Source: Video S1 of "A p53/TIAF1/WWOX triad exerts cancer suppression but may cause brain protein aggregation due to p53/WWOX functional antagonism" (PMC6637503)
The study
The authors examine the protein WWOX and two partners, p53 and TIAF1, in cultured cells and mice, testing among other things how cells with and without the Wwox gene migrate.

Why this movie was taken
It shows the wild-type (Wwox+/+) mouse embryonic fibroblasts in a gap-closure assay; a companion movie shows Wwox knockout cells. Cells were grown for 24 h in the left and right chambers of a culture insert, which was then removed, leaving a cell-free gap (nominally about 500 µm) between two cell sheets. The methods give serum-free or 2% serum medium for this assay, to limit proliferation; which was used here is not stated. Single panel, grey transmitted-light time-lapse, no fluorescent marker, 37 °C, 5% CO2. The clock at lower left appears to read minutes:seconds, from about 0 to 1440 min (24 h); 191 frames, so roughly 7.6 min apart if evenly spaced. Scale bar 200 µm.

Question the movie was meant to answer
How do wild-type cells at the two edges, and any cells in the gap, move and behave over time?

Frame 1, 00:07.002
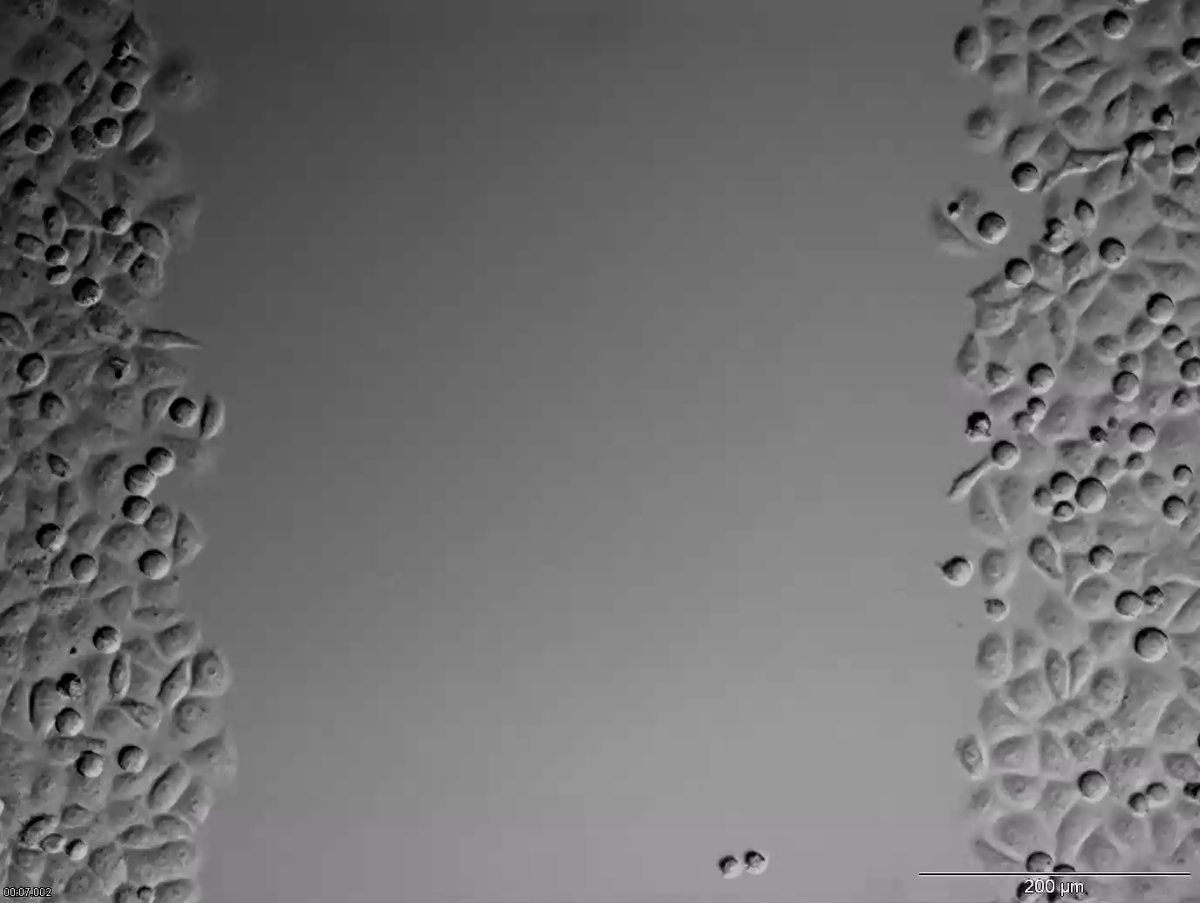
Two sheets of wild-type mouse embryonic fibroblasts face each other across a bare strip that the culture insert kept cell-free. Fibroblasts normally crawl by pushing out actin-driven lamellipodia, gripping the substrate through integrin adhesions and pulling the rear forward with myosin. In a crowded sheet, contact with neighbours restrains protrusion (contact inhibition of locomotion). Lifting the insert frees one side of each edge cell, which should polarise it toward the open space without the tearing damage of a scratch. The assay asks how cells carrying Wwox use that freedom: as a sheet or individually, how persistently, and what happens when the fronts meet.

At the first time point, seconds into the recording, migration has barely begun. The edges are still fairly straight, roughly 550–570 µm apart by the scale bar. Behind them, flat, polygonal cells are packed almost edge to edge, unusually cobblestone-like for fibroblasts, which probably reflects crowding. A few edge cells already have thin, spread margins or a tapered process reaching into the gap, so they are probably starting to polarise. Many round cells sit on or among the flat ones; they could be mitotic, weakly attached or dying, and the shrunken, rough-surfaced ones are probably dying. The gap holds only two small, rounded cells, showing no visible spreading.

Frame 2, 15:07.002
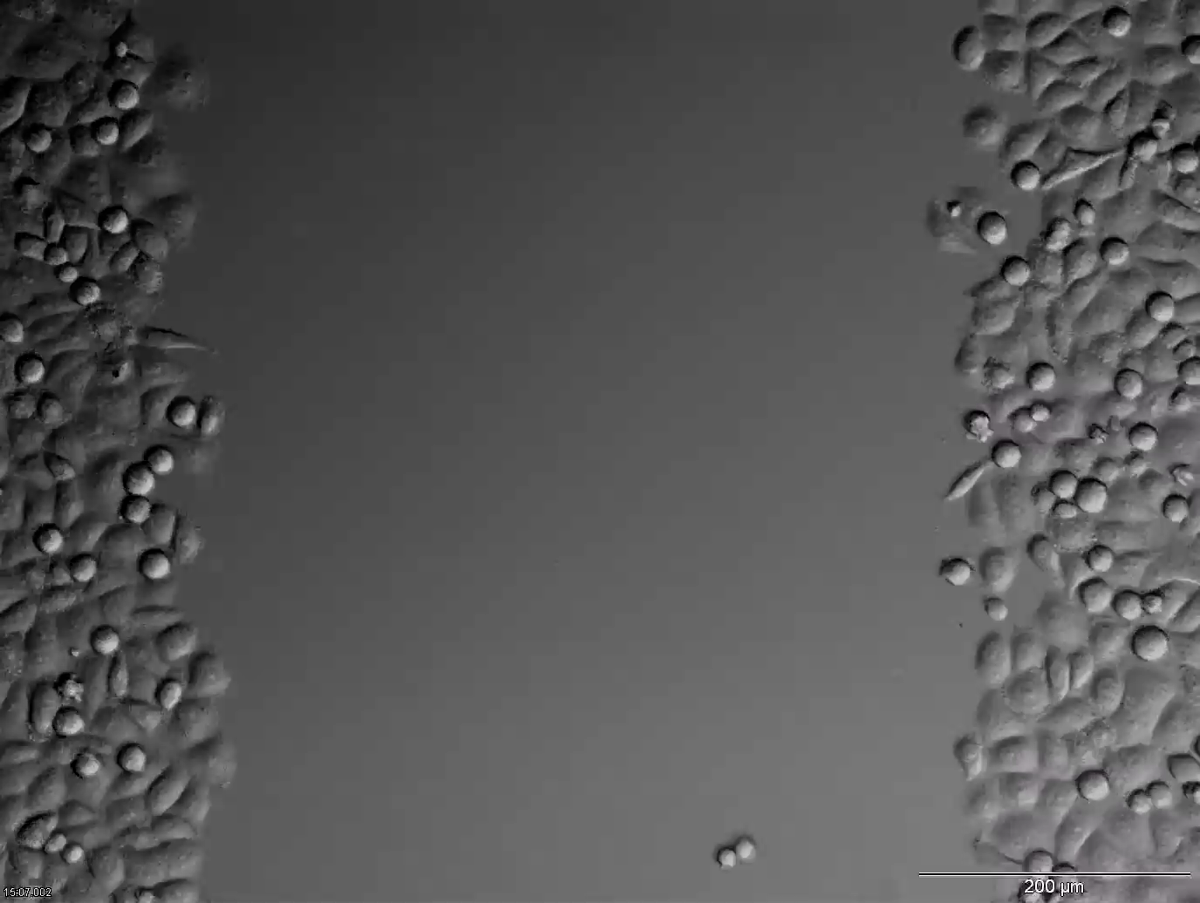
Both sheets are still in the slow start of migration: edge cells are testing the open substrate, but neither front has advanced measurably. The spindle-shaped cell on the left edge extends its tip about 10 µm into the gap while its body stays nearly in place, so it is protruding before it translocates. On the right edge, one flat cell's thin margin may reach a few micrometres farther. Lighting and contrast have shifted, making such faint margins hard to judge. Probably the freed side is building actin protrusions and new adhesions, while attachments to neighbours still hold the cell bodies.

Within the sheets most cells keep their positions, although one or two flat cells have rounded up, possibly for mitosis or through loss of adhesion. The two gap cells sit slightly closer together but remain round, which fits weak attachment and passive drift better than crawling.

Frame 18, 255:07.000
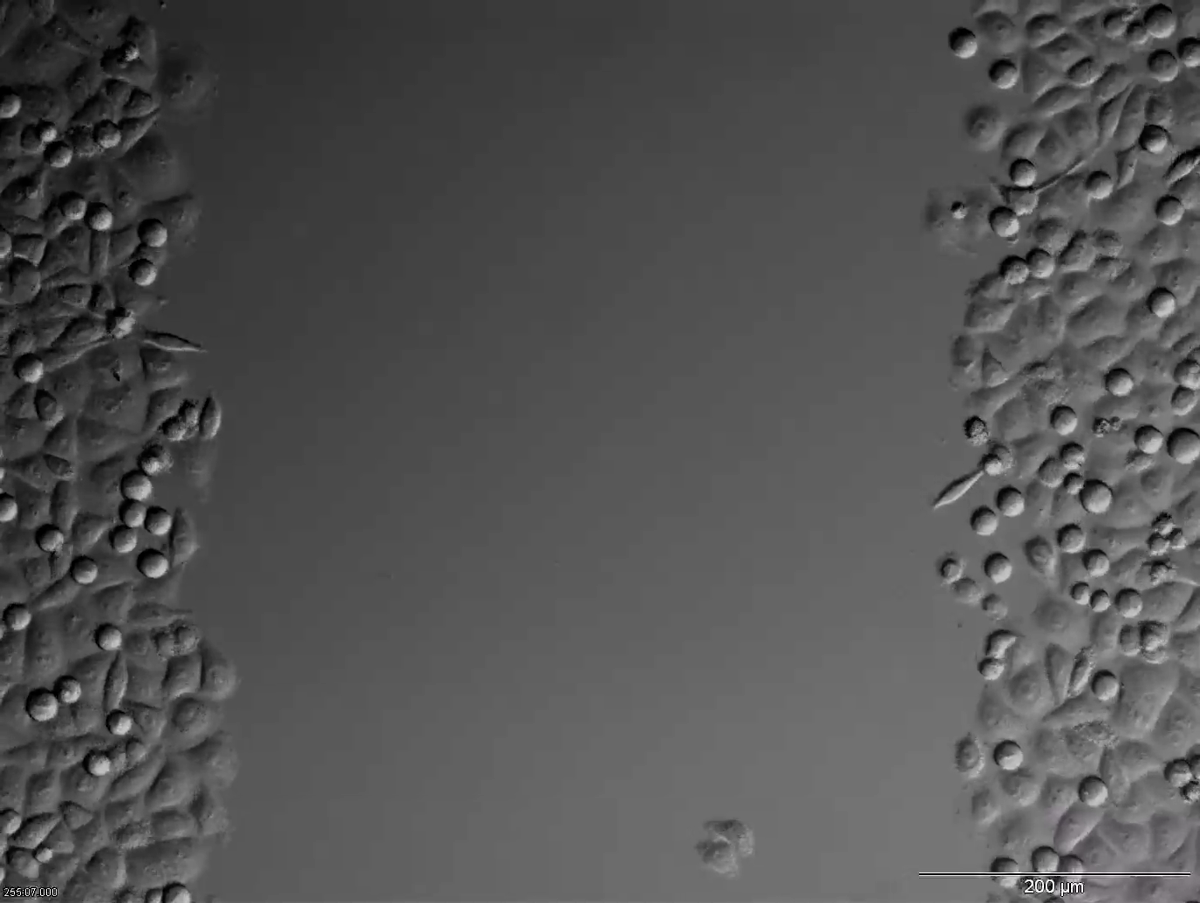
Four hours in, the sheets still do not migrate collectively: the fronts have closed only about 4 µm and remain about 550 µm apart, so losing a neighbour on one side has not been enough to start sustained advance. Edge cells keep thin margins, but their bodies stay put, probably held by neighbours or short of growth-factor drive if serum is low. Individual cells are more active: the spindle cell on the right edge elongates and gains roughly 10 µm, while its counterpart on the left stalls. Inside the right sheet, another spindle cell repeatedly changes shape and shifts toward the gap.

The two gap cells flatten in turn, one within about an hour, the other later, so they were viable and can attach; my passive-drift reading holds only for the start. They spread without travelling.

In the right sheet, a round cell becomes a pair that then flattens, fitting division, so some round cells are mitotic. Rough-surfaced cells may include blebbing daughters as well as dying ones; the persistently shrunken cell at the right edge is probably dying.

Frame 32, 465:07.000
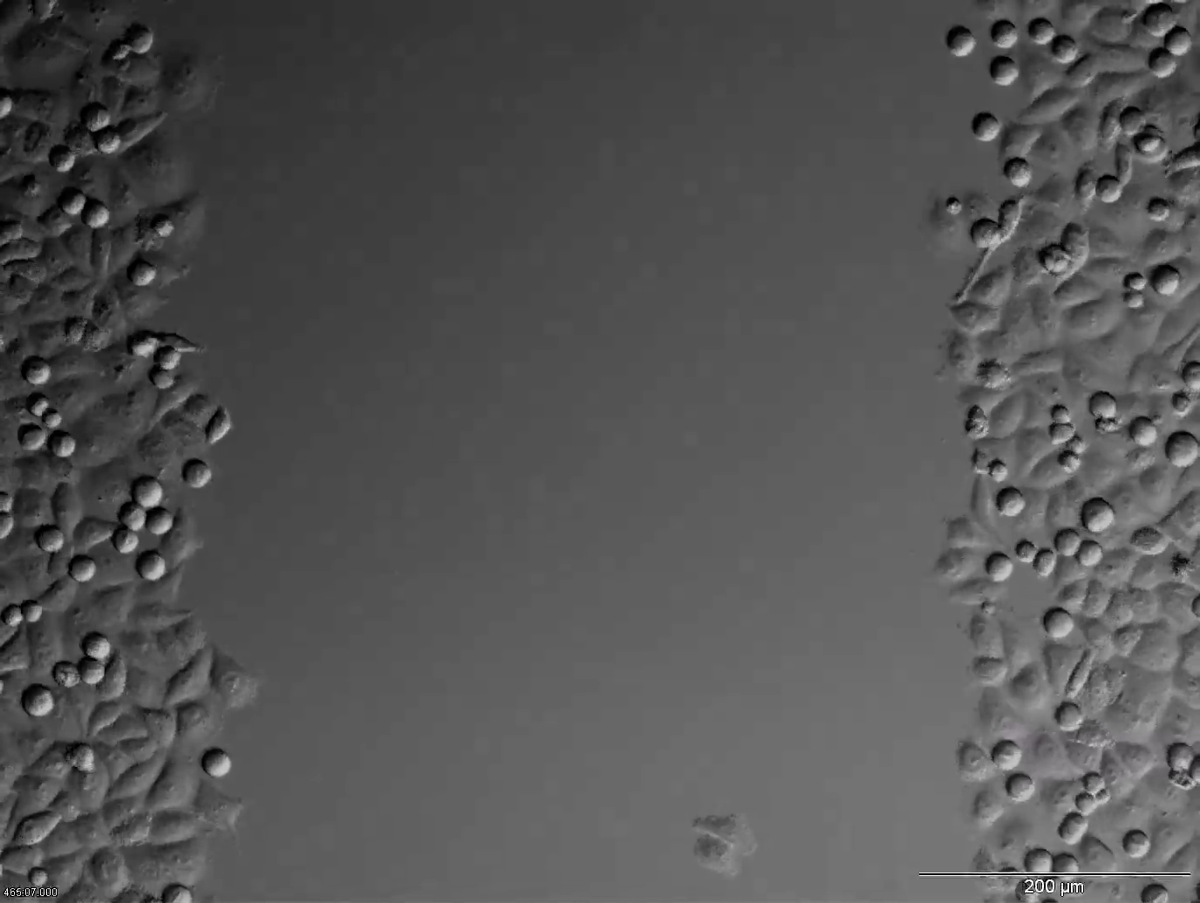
Nearly eight hours in, edge cells are still protruding locally and the sheets have not begun to advance together. Both fronts average within about 10–15 µm of where they were. The largest gain is on the lower left edge, where a flat cell spreads a broad, ragged margin roughly 15 µm into the gap. On the right edge, several round cells flatten into a small spread group, so part of that gain is re-adhesion, not crawling.

Protrusion is not persistent. The right-edge spindle cell, earlier the most advanced there, holds its process for hours, then retracts and rounds up within about an hour, probably through actomyosin contraction as its adhesions release; division or death is also possible. The restless spindle cell reaches the margin and turns along it, not into the gap.

In the right sheet, one round cell gives way to two smaller ones, fitting cytokinesis, so proliferation continues. The gap pair stays spread but barely travels.

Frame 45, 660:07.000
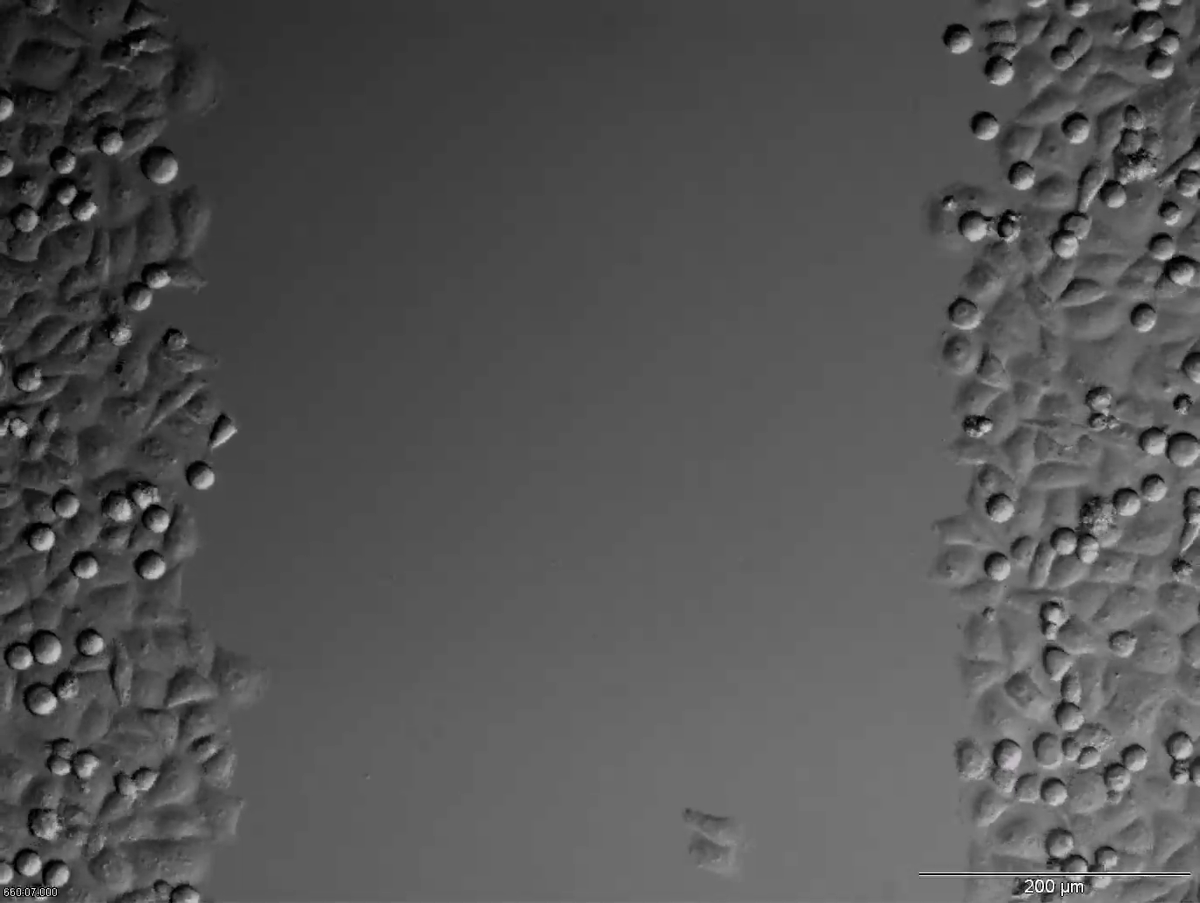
Eleven hours in, the wild-type sheets are still turning cells over in place more than migrating. The lower-left edge cell extends its broad margin perhaps another 5 µm, but most of both fronts hold, leaving the gap roughly 540 µm wide. Neighbour restraint alone may not explain this: the gap pair, free of any sheet, reshapes and elongates yet shifts only about 10 µm. Weak migratory drive, perhaps from low serum, probably contributes.

Adhesion changes faster than position. On the lower left edge a cell that has been round for hours becomes two, and both daughters flatten into the margin within about two hours, so division supplies some of the edge's new spreading. A rough-surfaced right-edge cell becomes smooth and wedge-shaped, so roughness need not mean death. Conversely, flat cells on both edges round up, fitting mitotic entry, although detachment remains possible. In the right sheet, one large round cell gives way to two, probably by division.

The restless spindle cell shortens its long process over hours, then collapses within about 15 min into a small, rough body. Strong contraction or death would look alike here; only renewed spreading or its absence can settle that.

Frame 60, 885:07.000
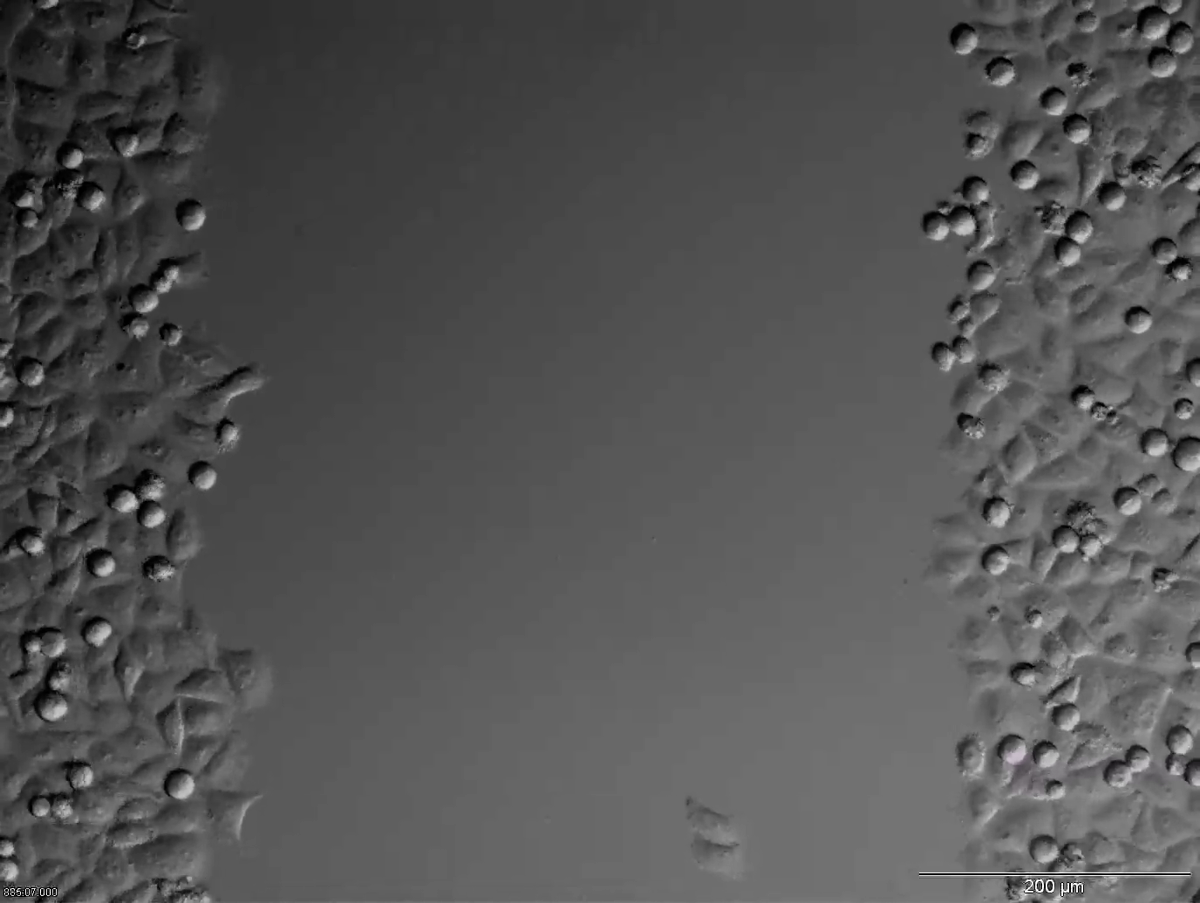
Nearly fifteen hours in, the wild-type fibroblasts begin to make stronger local protrusions, but still not a collective advance. The gap has narrowed to about 530 µm, mostly through the left front. The clearest gain is halfway along that edge, where a cell sends a process some 25–30 µm into the gap over the last few hours. Its spindle-shaped neighbour, formerly leading there, rounds up instead. The lower-left margins gain at most about 10 µm, and a broad spread cell on the upper right edge rounds up, giving back ground. The gap pair still does not travel.

Rounding is now better explained, at least in one cell: on the right edge a flat cell balls up and within about two hours gives way to two smaller cells, fitting mitosis. Division thus probably competes with protrusion by dismantling edge adhesions.

The rough body at the right margin, apparently the restless spindle cell, re-spreads and stretches into a long spindle, then collapses again within about 30 min. That rules out death at its earlier collapse; cycles of adhesion and contraction fit better.

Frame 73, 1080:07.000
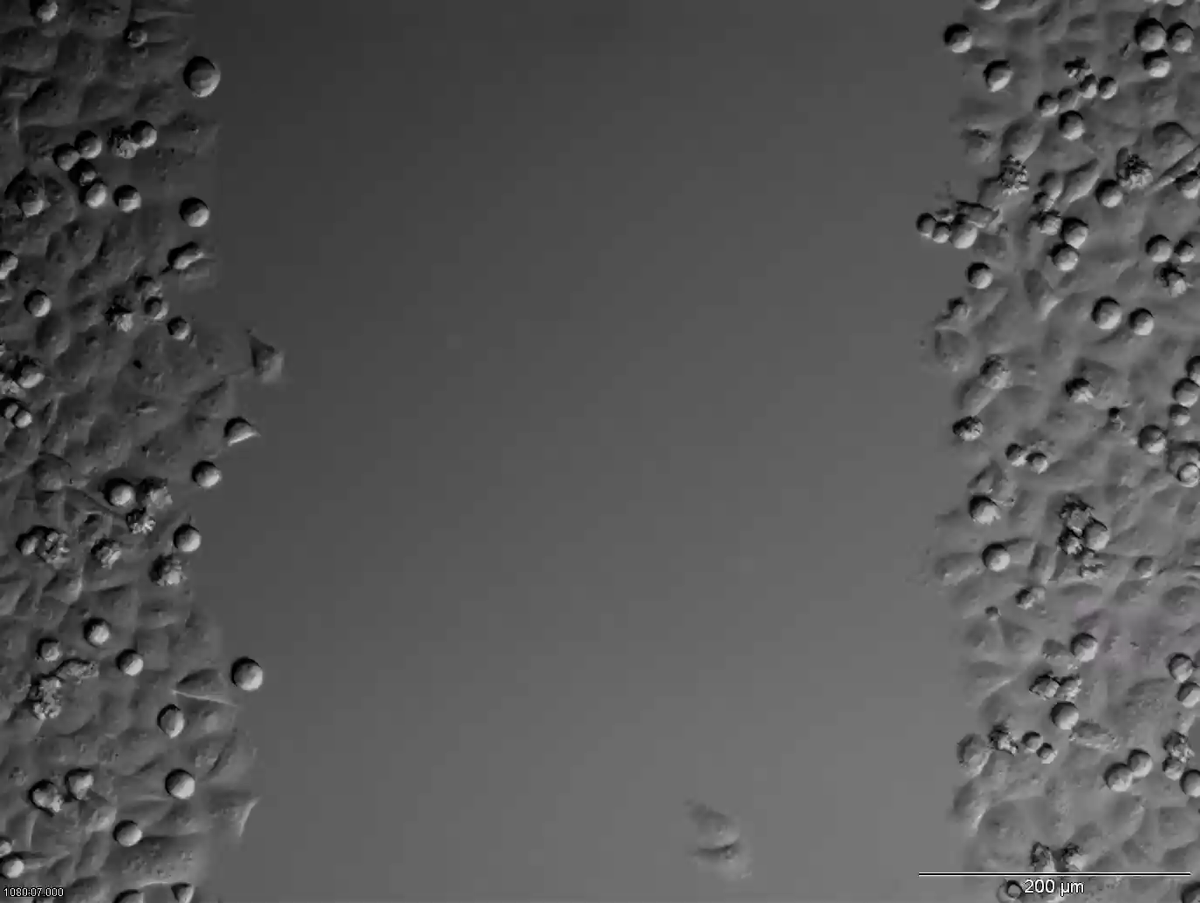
Eighteen hours in, one wild-type fibroblast finally carries its body into the gap, though its sheet does not follow. Halfway along the left edge, the cell that sent out the long process draws its body up into it, becoming a compact, roughly triangular cell with its leading margin about 15 µm farther out. That fits adhesion at the front followed by myosin-driven retraction of the rear. Its balled-up neighbour regrows a pointed process. The gap has crept to about 525 µm, only some 5 µm narrower over three hours, and the free pair again barely travels.

Rounding still sets back the front: the broad lower-left margin cell lasts nearly the whole interval, then balls up within about 15 min, probably entering mitosis. Inside the right sheet a flat cell rounds, stays round for over two hours, then gives way to two smaller cells, strongly suggesting division. A round pair on the right edge re-spreads, restoring ground rather than gaining much. The restless cell elongates and collapses again, supporting repeated contraction over death.

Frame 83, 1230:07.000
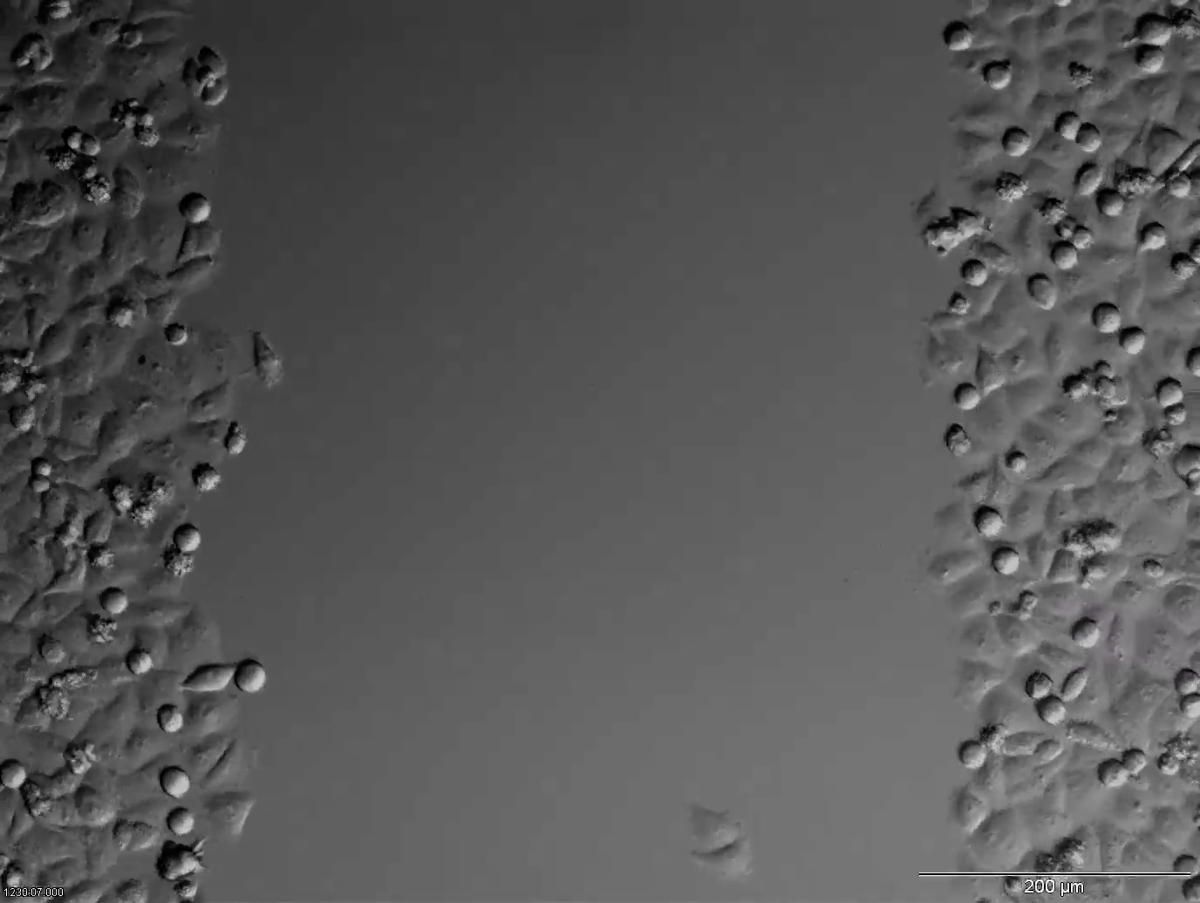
At 20.5 hours, the wild-type sheets still turn over adhesion and shape with only a few micrometres of advance, leaving the gap about 520 µm wide. The compact triangular cell midway along the left edge narrows but gains no further ground, so its earlier step did not become persistent migration. Its neighbour retracts the pointed process and becomes rounded and rough. The free pair stays attached and barely travels.

Rounding continues to cost the front. At the upper left edge, an unusually large round cell lasts at least 90 min, then splits within about 15 min into three bodies at once, with a fourth, smaller one soon visible between them. That fits a multipolar division of an oversized, perhaps polyploid cell, although apoptotic fragmentation is possible. Along the right edge, an elongated cell balls up within about 30 min. Nearby, a round cluster briefly spreads a ragged margin, then largely contracts into a rough clump, suggesting weak adhesions that yield to actomyosin tension.

The lower-left cell I thought was entering mitosis remains undivided after 150 min; delayed mitosis or simple loss of adhesion are both possible.

